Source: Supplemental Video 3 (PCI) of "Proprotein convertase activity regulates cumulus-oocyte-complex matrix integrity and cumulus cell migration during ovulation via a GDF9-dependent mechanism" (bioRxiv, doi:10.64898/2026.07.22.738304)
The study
The authors block proprotein convertases (PCSKs, enzymes that cut precursor proteins) with a pan-inhibitor, PCI, in mouse follicles, in cumulus-oocyte complexes and in isolated oocytes, and test what these enzymes do during ovulation.

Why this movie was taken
It tests whether PCI acts on the oocyte itself. Oocytes from hormone-primed CD-1 mice were mechanically stripped of their cumulus cells (denuded), washed free of milrinone, which holds meiosis arrested, and cultured singly in microwells with 10 µM PCI, present from the start. A matching control movie without PCI is a separate file. This is label-free brightfield imaging in an EmbryoScope+ time-lapse incubator (red LED light), grey scale with no fluorescent marker. There is one panel: one well with one oocyte; the large bright ring is the well edge. The well number is printed bottom left and hours in culture bottom right, 0.1 h to 15.6 h, with frames about 10 min apart. No scale bar is given.

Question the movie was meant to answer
How does a denuded oocyte look and change over about 16 h of culture with PCI, and when do any visible changes happen?

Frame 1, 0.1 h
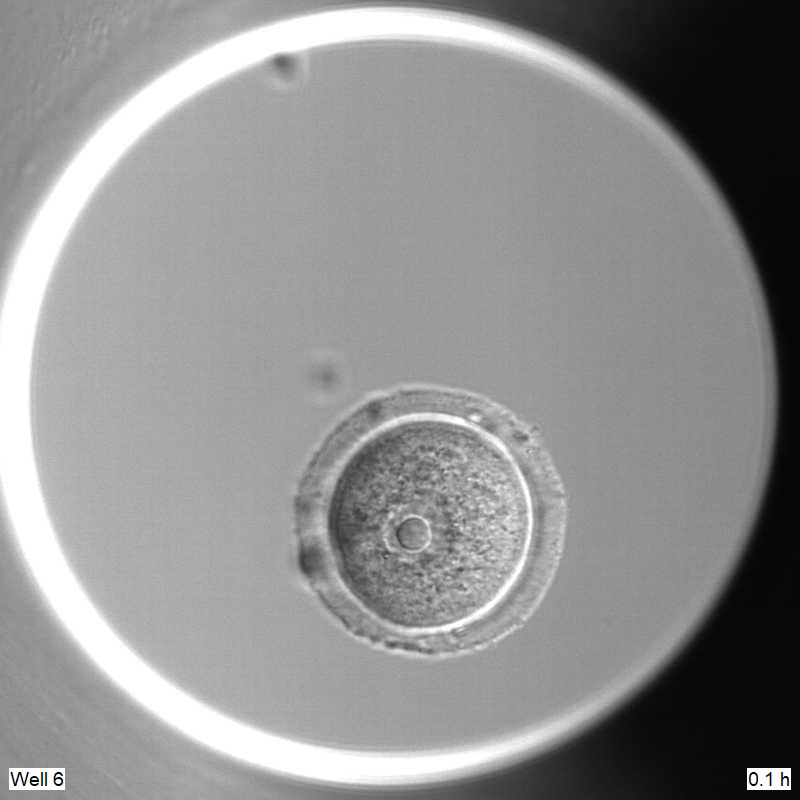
This is a fully grown mouse oocyte held in prophase I of meiosis, with its nucleus, the germinal vesicle (GV), apparently still intact. A smooth, round nucleolus stands out within it, partly bounded by a fainter arc that is probably the nuclear envelope, slightly off-centre in evenly granular cytoplasm. The oocyte fills a round zona pellucida, its glycoprotein coat, leaving little perivitelline space. Small dark remnants on the zona are probably residues of the stripped cumulus cells. No polar body is visible.

In the follicle, granulosa and cumulus cells help keep oocyte cAMP high, which restrains CDK1–cyclin B; milrinone does the same by blocking the phosphodiesterase PDE3A. Once it is washed out, cAMP falls and CDK1 activates. Mouse oocytes then usually dissolve the GV within 1–3 h, assemble a spindle and extrude a first polar body at roughly 8–12 h, arresting at metaphase II.

With no cumulus layer, PCI can act here only on the oocyte or its coat. Convertases process secretory and surface proteins, and the zona proteins carry a convertase-type cleavage site, so candidate effects include failed maturation, changes at the oocyte surface or zona, or loss of viability. At 0.1 h the oocyte looks healthy, providing the baseline.

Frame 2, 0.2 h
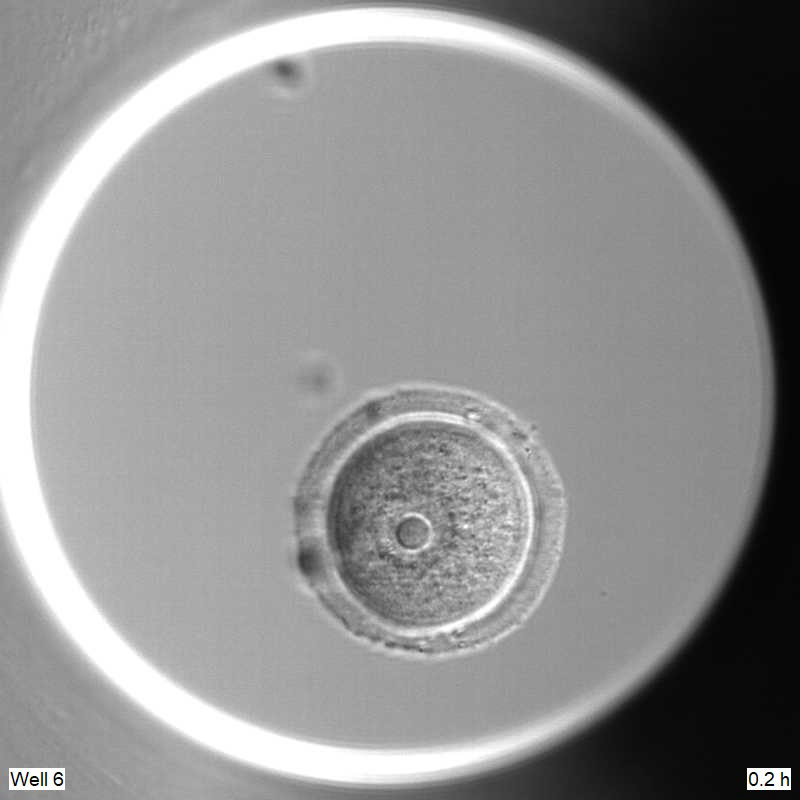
The oocyte is still in prophase I arrest as far as its visible structure goes: over these 10 minutes the round nucleolus stays sharp and in the same place, the cytoplasm stays evenly granular, and the cell still fills its zona. The faint arc beside the nucleolus is harder to trace now, but the focus has shifted slightly, so this is not evidence that the nuclear envelope is breaking down.

A quiet interval is expected this early. After milrinone is washed out, cAMP has to fall and PKA activity drop before CDK1–cyclin B can activate enough to dismantle the envelope and nucleolus, and any such signalling would be invisible in brightfield. The unchanged cell outline and zona also show that PCI causes no immediate gross damage, such as lysis or shrinkage, though they say nothing yet about slower effects.

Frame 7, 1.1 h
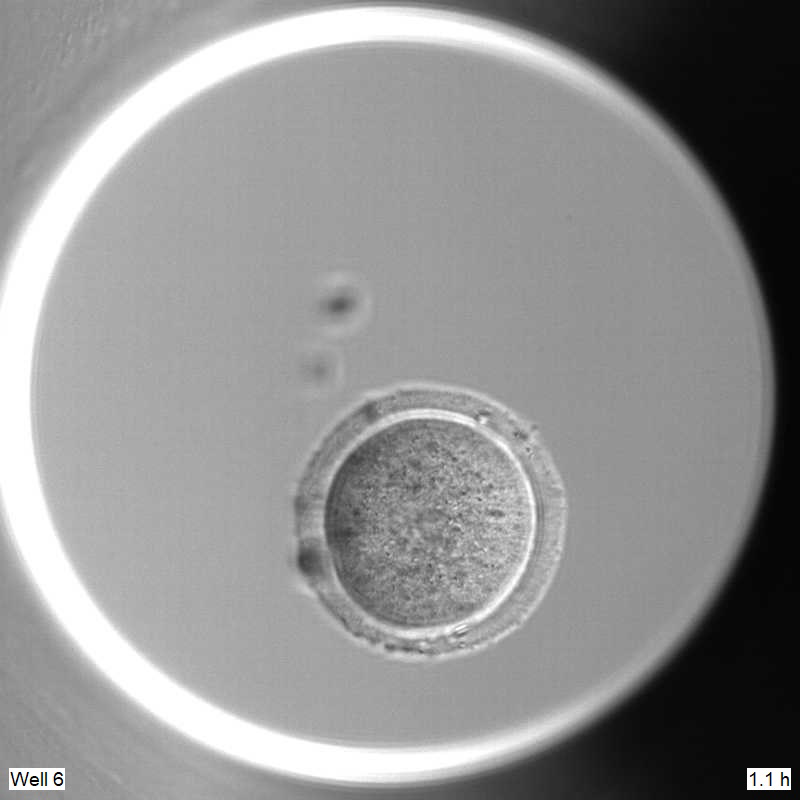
The oocyte has resumed meiosis: germinal vesicle breakdown (GVBD) becomes visible between 0.8 and 0.9 h. At 0.4 and 0.6 h the nucleolus still sat inside a traceable nuclear boundary, so the fainter arc at 0.2 h was indeed only focus. At 0.8 h the boundary is harder to see but the nucleolus is still sharp; by 0.9 h the nucleolus is gone, and at 1.1 h granular cytoplasm fills its place. Its absence in both frames, with zona and granules still well resolved, makes a focus change unlikely.

Falling cAMP has probably let CDK1–cyclin B pass its switch-like threshold, phosphorylating lamins and nuclear pore proteins and dispersing the nucleolus while chromosomes condense. That feedback would explain a long quiet phase followed by loss within one frame interval. The timing is at the early end of the usual range, so 10 µM PCI did not block GVBD here. The spindle and chromosomes cannot be identified, and no polar body is visible.

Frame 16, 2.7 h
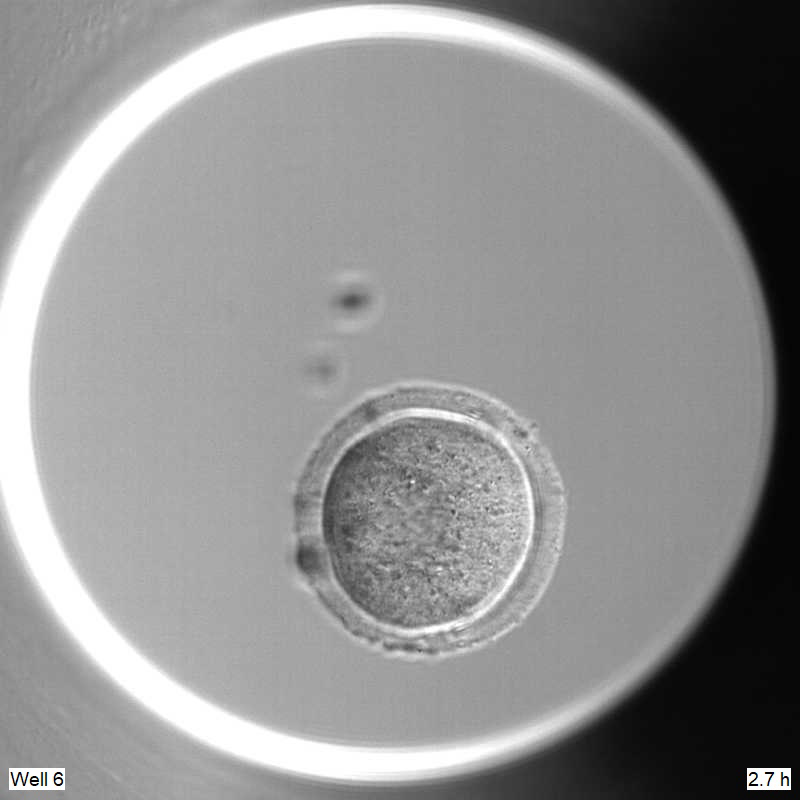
The oocyte is in the early, mostly invisible part of meiosis I. The nucleolus does not return in any frame after 1.1 h, which confirms that GVBD was real. From about 1.8 h the cell's centre looks somewhat smoother and paler than the coarser granules around it. This may be organelles rearranging around the condensed chromosomes and a forming spindle, but neither can be identified, and the contrast is weak.

In other mouse oocytes, microtubule-organizing centres at this stage build a microtubule ball around the chromosomes, which becomes bipolar over several hours as CDK1 activity climbs.

By 2.7 h the oocyte's outline is slightly less round, with gently flattened stretches. Cortical softening, known from meiosis I, could explain this, though a small tilt or focus change could too. The zona is unchanged and no polar body is visible, as expected less than 2 h after GVBD. The cell remains intact, so PCI shows no clear toxicity so far.

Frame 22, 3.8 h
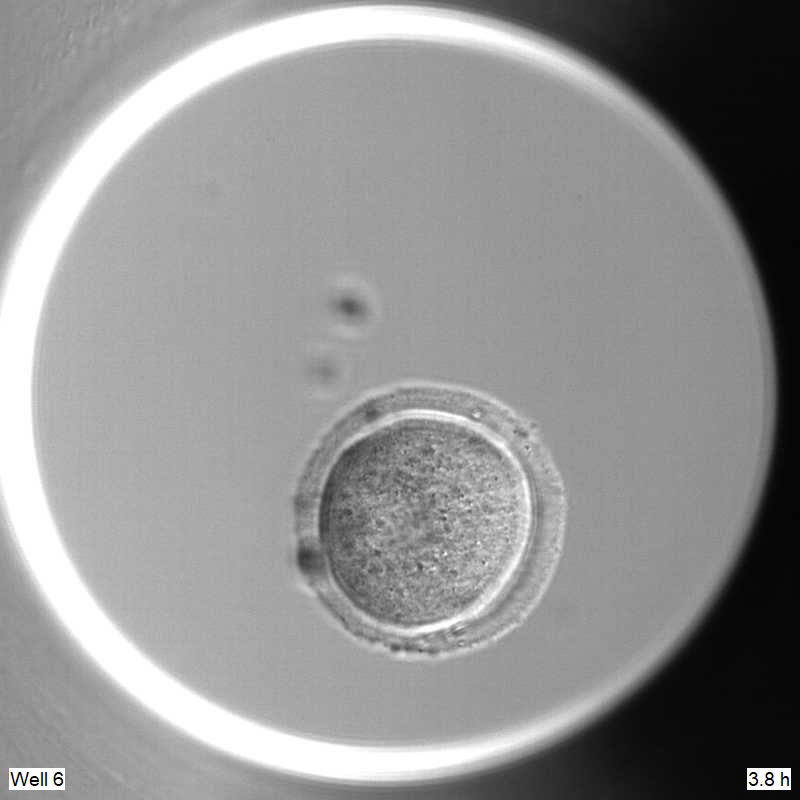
The oocyte is still in early meiosis I, about 3 h after GVBD, and passes no new visible landmark. The central cytoplasm stays somewhat smoother than its surroundings in most frames, though less distinctly by 3.8 h. That fits a spindle region that keeps larger organelles out, but does not prove one. In other mouse oocytes, this is when the microtubule ball becomes bipolar and chromosomes begin to align, with the spindle checkpoint restraining the APC/C.

The flattened stretches of the cell outline persist through every frame, most clearly on one flank, where the surface stands slightly off the zona. A passing focus change is therefore less likely, although the oocyte's resting tilt could still contribute. Cortical softening remains a plausible cause: in meiosis I of mouse oocytes, Arp2/3-nucleated actin thickens the cortex and excludes myosin-II, lowering its tension [PMC7125192]. The untreated oocyte of the matching movie flattens in the same way at this age, and more strongly, so PCI is not needed to explain it.

The zona is unchanged, the cell remains intact, and no polar body is visible, as expected this early.

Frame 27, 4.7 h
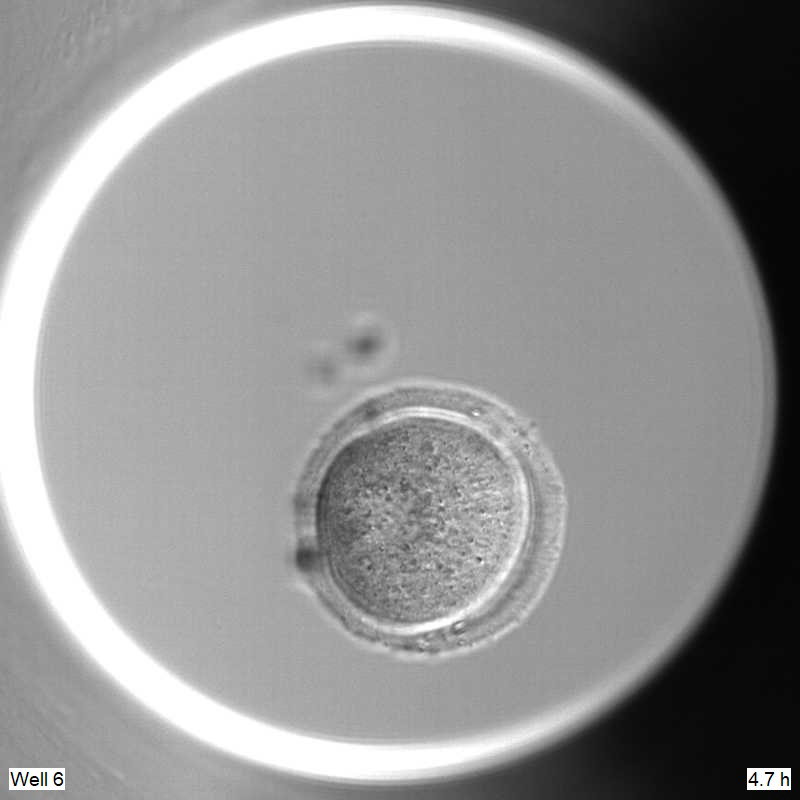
The oocyte remains in meiosis I, almost 4 h after GVBD, and passes no clear new landmark. A smoother, paler patch is still discernible until about 4.3 h, now slightly toward the flank with the cumulus residue. By 4.5 to 4.7 h it is no longer distinct, and the centre is about as granular as its surroundings. Such a weak, short-lived displacement is not firm evidence of spindle migration; if the patch does mark the spindle region, its nearly central place fits this stage.

In other mouse oocytes, kinetochores are still correcting their microtubule attachments now, and the checkpoint keeps securin and cyclin B1 largely protected. Actin-driven movement of the spindle to the cortex generally comes later, so a static-looking cell can still be progressing.

The flattened outline neither deepens nor rounds up, and no bulge or polar body is visible. The intact surface, fine granularity and unchanged zona still give no sign of PCI toxicity; the test of completing meiosis I lies ahead.

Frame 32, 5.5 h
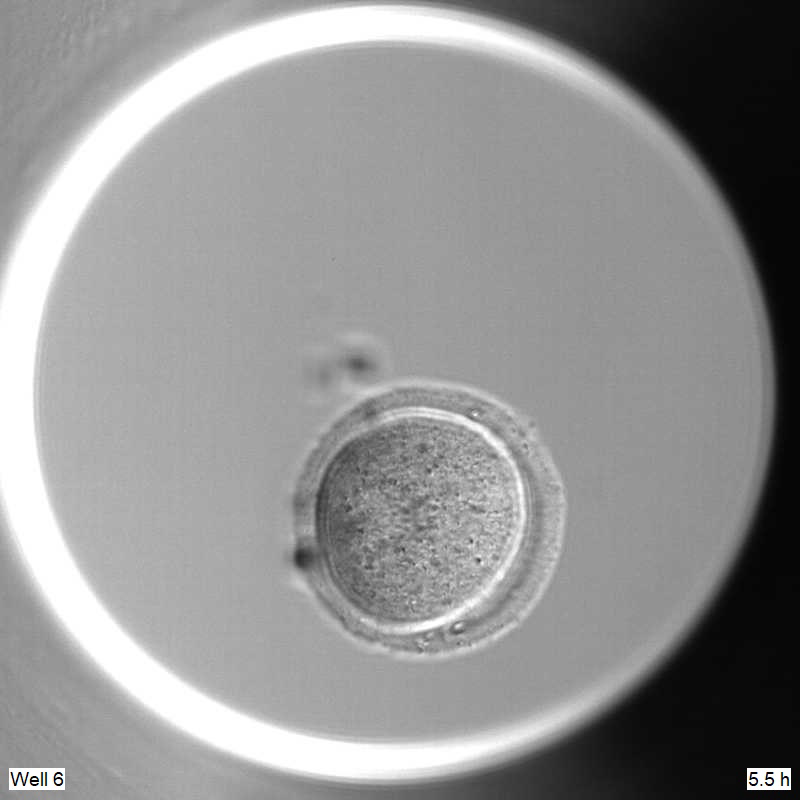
The oocyte stays in meiosis I, now more than 4.5 h after GVBD, and passes no visible landmark. The paler central patch gives no firmer evidence of a spindle: the middle of the cell shows a small, slightly darker granular area in several frames, and by 5.5 h the texture is nearly even. The earlier reading of that patch as a spindle region is therefore weakened; uneven organelle packing or slight focus differences could explain it equally well.

In other mouse oocytes, the bipolar spindle is still aligning its chromosomes at this age, before APC/C activity brings on anaphase, so a still exterior does not mean that PCI has stalled the cell. The flattened flank and the space beneath the zona persist without clear growth, which argues against progressive shrinkage. No cortical bulge or polar body is visible, and the surface and zona remain intact.

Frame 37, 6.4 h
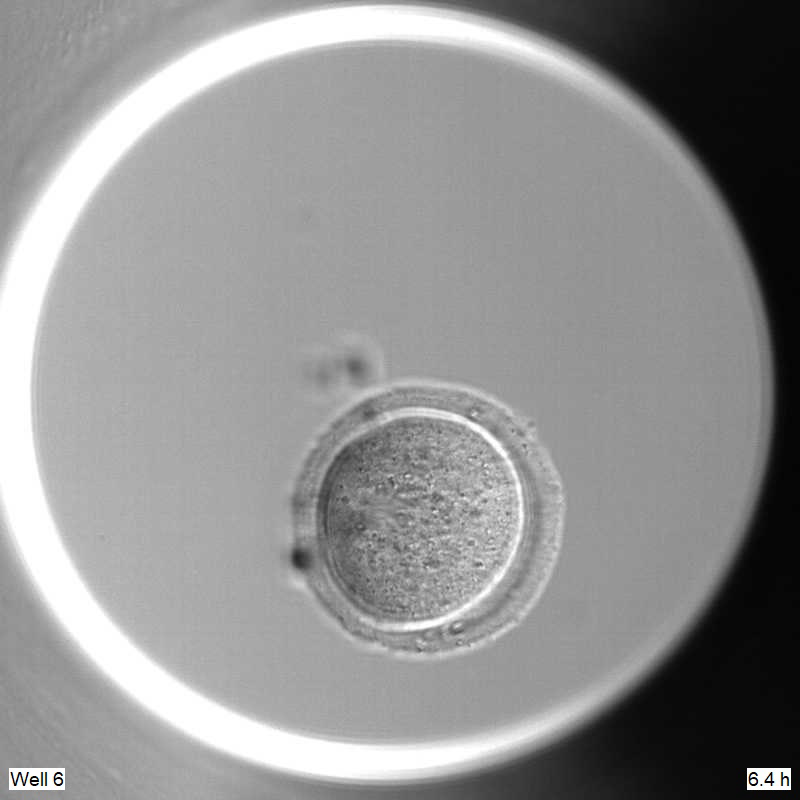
The oocyte is probably now in late meiosis I with its spindle lying off-centre. From about 5.9 h a smooth, faintly streaked patch with few granules emerges between the cell's centre and the flank with the cumulus residue, and it is clearest from 6.1 to 6.4 h. It stays roughly a third to half of the way from the centre to that flank and does not move steadily closer. Its streaks run roughly toward the cortex, as expected of a spindle that excludes larger organelles. This partly restores the spindle reading that I weakened at 5.5 h, although the chromosomes remain unseen, and movement toward or away from the viewer could not be detected.

In other mouse oocytes, formin-2-nucleated actin and myosin help push the spindle to the nearer cortex, making the later division highly unequal. About 5.5 h after GVBD is a plausible time for an off-centre spindle, so PCI has probably not prevented spindle assembly, but its migration is inferred from position, not seen. No cortical bulge or polar body is visible, and the outline and zona are essentially unchanged.

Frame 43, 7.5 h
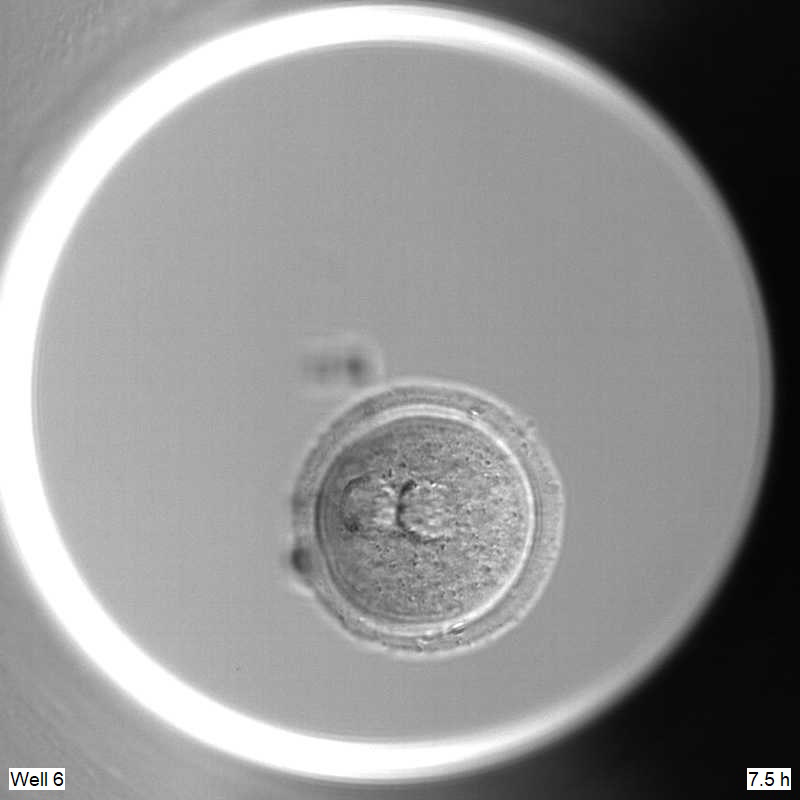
The oocyte has probably entered anaphase I and begun extruding its first polar body, about 6.5 h after GVBD. Between 6.6 and 7.3 h it shows no sharp landmark and the streaked patch fades. Then, by 7.5 h, two dark curved boundaries with pale, streaked, granule-poor cytoplasm between and beside them appear in that same region, between the cell's centre and the flank with the cumulus residue. This strengthens the spindle-region reading. The curves could be the edges of a bulge and its furrow, lying above or below the cell body and seen partly face-on.

Such abruptness fits the APC/C switch: once the checkpoint is satisfied, securin and cyclin B1 are destroyed, separase cuts cohesin, and a contractile ring closes around one end of the spindle. Membrane folding or early damage is an alternative, and no separate polar body is visible yet. The cell outline also looks rounder and fuller, although focus has shifted. If extrusion completes, PCI will not have blocked meiosis I.

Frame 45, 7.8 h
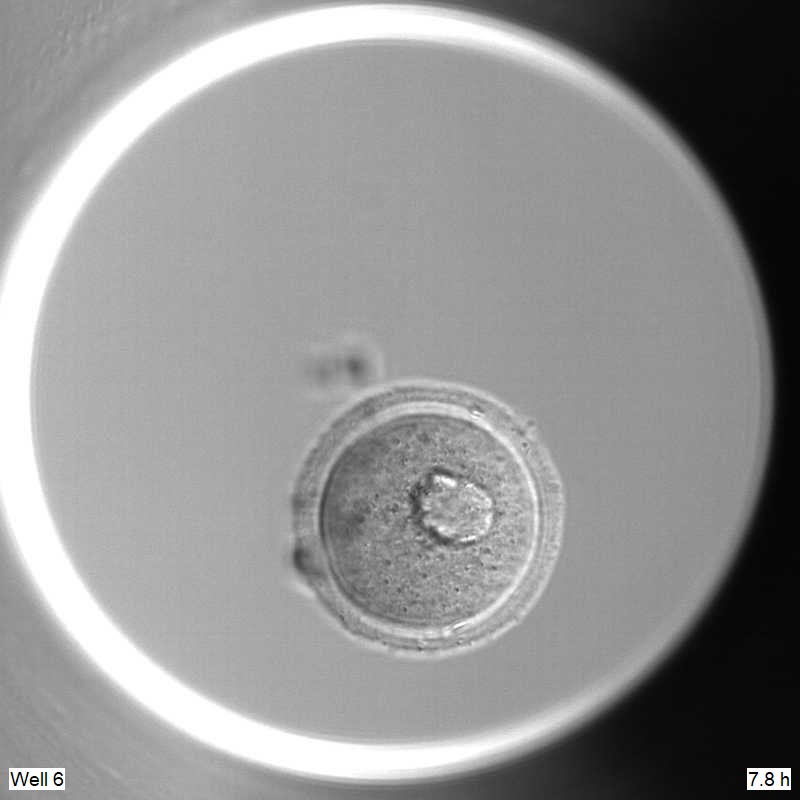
The oocyte has most likely finished anaphase I and is pinching off its first polar body, about 7 h after GVBD. At 7.7 h, streaked, granule-poor cytoplasm still forms two lobes joined by a narrow waist, together about half the oocyte's diameter across. By 7.8 h the lobe nearer the cumulus residue has given way to granular cytoplasm, while the other has become a single, sharply outlined oval body nearly two-fifths as wide as the oocyte. It overlies the cell, so it is probably a polar body seen face-on; a vacuole or fragment is unlikely.

The waist could be a furrow closing around the spindle's midzone. Alternatively, both lobes could be bulges of the surface that draw together: the untreated oocyte of the matching movie, seen in profile, first raises a two-lobed bulge of similar width, which becomes one body within about 10 minutes. The pair lies over the place of the earlier streaked patch, which supports that patch as the spindle region and puts the division site on the surface facing toward or away from the viewer.

In other mouse oocytes, the cortex protrudes once anaphase has begun, and anaphase takes about 25 minutes [PMC6168559], which fits this pace. RhoA-driven actomyosin probably powers the constriction, though abscission cannot be judged here. PCI has apparently not blocked anaphase I; the zona and cell outline remain intact.

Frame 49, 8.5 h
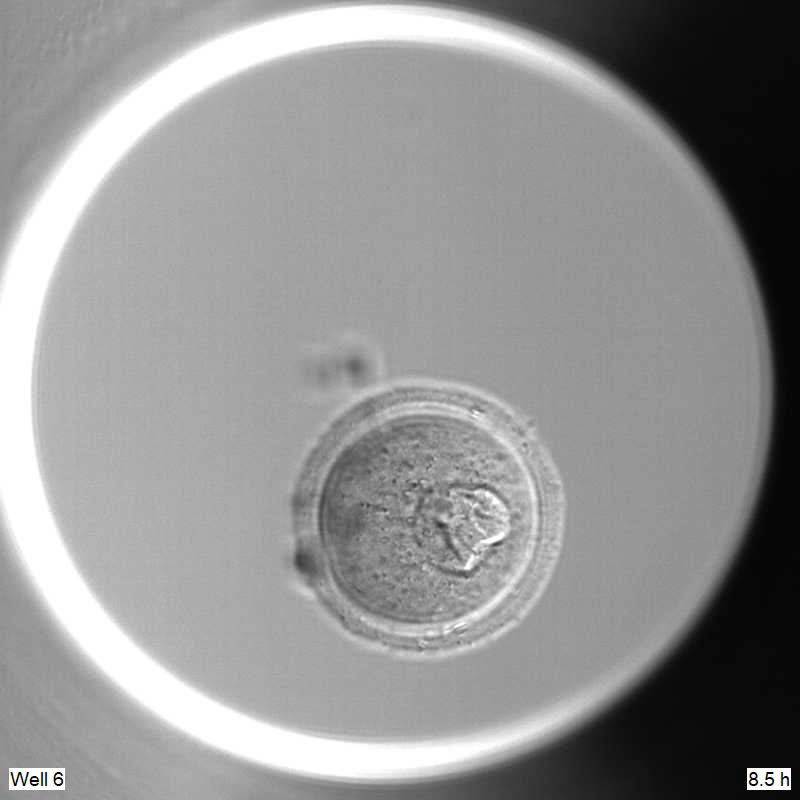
The oocyte has probably completed first polar body extrusion, and the polar body's own surface is now highly active. The smooth oval of 7.8 h becomes notched by 8.0 h and knobbly by 8.2 h, with a small rounded lobe at its edge. By 8.5 h it is an angular, folded body whose outer edge lies closer to the flank opposite the residue, while its inner edge has become harder to trace. Its shape changes in every frame, yet the oocyte's outline, granularity and zona stay steady, so the activity is local.

Leftover actomyosin contractility probably blebs and creases the polar body's thin cortex while it is squeezed beneath the zona. Early fragmentation, common in mouse first polar bodies, or an unstable furrow that could still regress would also fit; persistence of a separate body would argue against regression. In normal oocytes, CDK1 activity now rises again and a metaphase II spindle assembles, but neither is visible here. The polar body of the untreated oocyte in the matching movie also creases and changes shape from frame to frame at this stage, so the ruffling need not reflect PCI.

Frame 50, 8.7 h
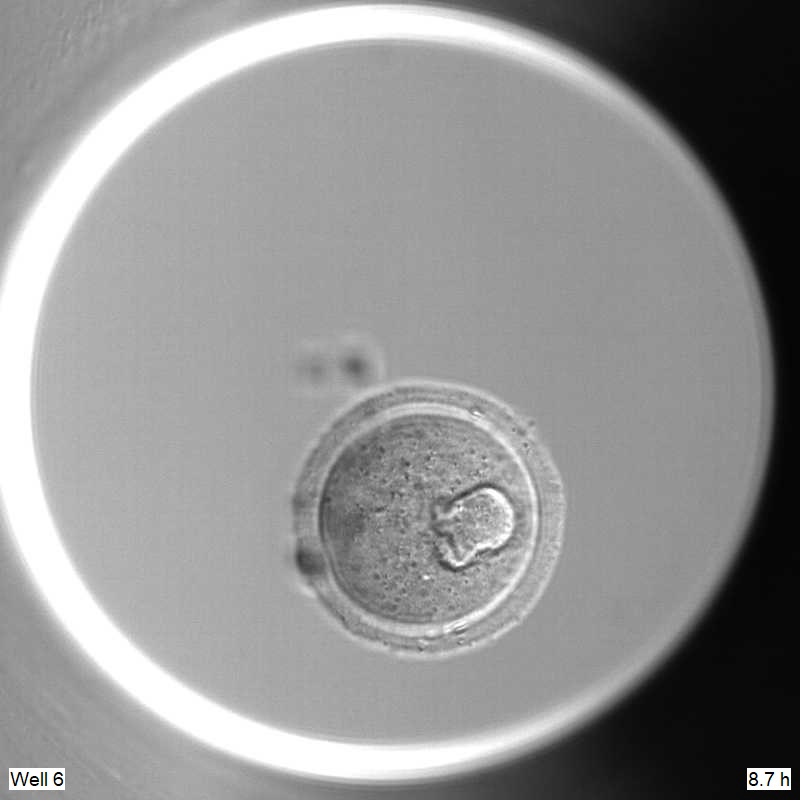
The first polar body is re-forming as a distinct, rounded body, so its surface activity has changed form rather than ended. The creases that crossed it at 8.5 h are gone by 8.7 h. Its outer side, facing the flank opposite the cumulus residue, is now a smooth dome around finely granular cytoplasm. Its inner side remains notched and drawn into small lobes, one of them larger and to the side. The whole boundary is traceable again, which weakens the idea that the furrow is regressing, though one frame cannot settle this and abscission remains unseen.

Probably the polar body's actomyosin cortex has relaxed over the dome, letting internal pressure smooth it, while contraction or blebbing continues on the inner side. The lobes could also be the start of fragmentation. The reversal within 10 minutes suggests a living, dynamic cortex rather than passive collapse.

The oocyte's outline and zona are unchanged, so PCI still shows no sign of general damage to the cell. The metaphase II spindle, if forming, is not visible.

